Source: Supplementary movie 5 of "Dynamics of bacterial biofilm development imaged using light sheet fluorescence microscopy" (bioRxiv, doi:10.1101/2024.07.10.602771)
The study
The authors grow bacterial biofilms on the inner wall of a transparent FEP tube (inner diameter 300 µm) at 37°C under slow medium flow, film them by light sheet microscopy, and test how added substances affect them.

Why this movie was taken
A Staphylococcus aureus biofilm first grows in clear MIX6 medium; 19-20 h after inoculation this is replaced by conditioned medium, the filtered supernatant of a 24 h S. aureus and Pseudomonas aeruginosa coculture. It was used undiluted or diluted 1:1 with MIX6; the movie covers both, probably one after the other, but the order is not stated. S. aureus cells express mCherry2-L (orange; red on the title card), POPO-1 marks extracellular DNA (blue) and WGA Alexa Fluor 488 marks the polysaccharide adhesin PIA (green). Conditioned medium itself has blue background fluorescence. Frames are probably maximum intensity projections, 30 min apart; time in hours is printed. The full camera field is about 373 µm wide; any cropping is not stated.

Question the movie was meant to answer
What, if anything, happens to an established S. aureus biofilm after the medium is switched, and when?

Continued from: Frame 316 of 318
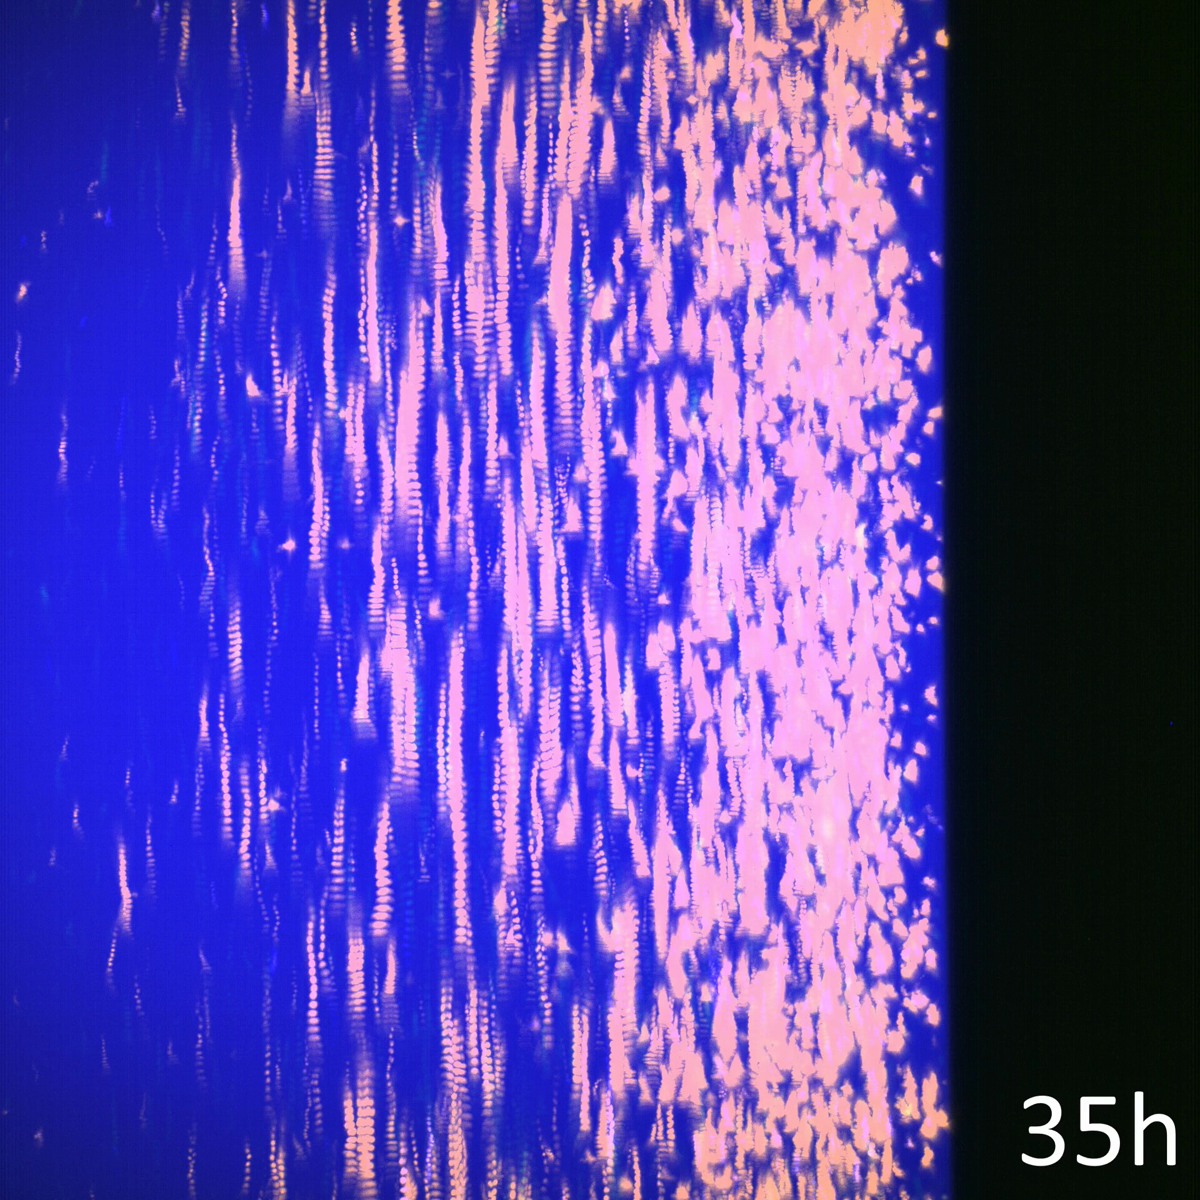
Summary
*Staphylococcus aureus* attaches to the tube wall, divides in place and stays joined in clusters that bind WGA, consistent with PIA or cell-wall sugar. In the first run, scattered colonisers at 1 h became fusing microcolonies by 4-7 h. mCherry rose steeply from about 6.5 h, and weakly anchored pieces slid at 8-10 h. POPO-1-accessible DNA spread through most colonies from 13 to 16 h, before conditioned medium arrived. Filtrate background appeared at 16.5-17 h. Abrupt rearrangements came at 11, 17 and 22 h, and by 24 h nearly all colonies had left the wall, with drifting clusters filling the lumen. The second run, in 1:1 medium, began with two large aggregates, exposed DNA by 4-6 h and gained mCherry from 12 h. Filtrate background appeared at about 23 h. Colonies crept along the wall and jolted or recoiled at 17, 22, 27 and 33 h, recovering their places after the last, yet were gone by 34 h. Both collapses look like slow weakening of attachments followed by sudden mechanical failure, releasing cells and matrix together.

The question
Largely answered for what happens and when, not for why. Both biofilms detached after conditioned medium arrived: about 7 h after its background appeared when undiluted (frames 103, 130, 132), and about 11 h after when diluted 1:1 (frames 266, 309, 311). From the half-way point of each rise the delays are 6.5 and 9 h, so with one run each a dose effect is uncertain. An unexposed biofilm in the authors' first movie stays on its wall and thickens past 40 h, which supports a filtrate effect. A biofilm given HQNO alone at 20 h holds until about 43 h, so at that dose HQNO does not reproduce the early collapse. Many fragments stayed mCherry-positive, favouring detachment over wholesale lysis, though viability is untested and filtrate background hides DNA changes. The rearrangements at 11, 17 and 22 h are not filtrate effects: they recur every 5-6 h, at matching clock times in both runs, and similar steps occur in the unexposed film. Cause is not proven, because flow was not measured, the biofilms differed, and background times the exposure 2-3 h before or after the nominal 19-20 h. The active component cannot be identified; proteases, nuclease and rhamnolipids (PMC4909806) are candidates.

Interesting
1. The biofilm behaves as a viscoelastic gel. In the second run colonies creep one way, spring back 10-27 µm within 30 min at 22 h, and at 33 h are displaced and return to within a micrometre. Lobes move whole, so cell-to-cell cohesion outlasts wall attachment. I am fairly sure of the recoil; interrupted flow as its trigger is likely but unmeasured. Creep also quickened two- to threefold or more around filtrate arrival, which might be softening. Test by recording flow, stopping it on purpose, and comparing recoil with protease, DNase I, dispersin B or rhamnolipid.

2. The huge colony in the second run stays dim in mCherry but rich in POPO-1 dots, while smaller colonies brighten from their rims at 13-14 h (frame 246). The HQNO film shows a similar dim core with a bright rim. The interior may be oxygen-poor, starved or partly dead, and I am moderately sure, since scattering and poor mCherry maturation are alternatives. Test with oxygen sensors, an oxygen-independent reporter and viability staining of sections.

3. DNA exposure began at 4-6 h in one run and about 13 h in the other, earliest in the largest aggregates, and was already widespread at 8 h in the unexposed film. Crowding may trigger lysis, but carried-over dead cells or staining differences could explain it, so my confidence is low. Test controlled inoculum clump sizes, with *atl* mutants.

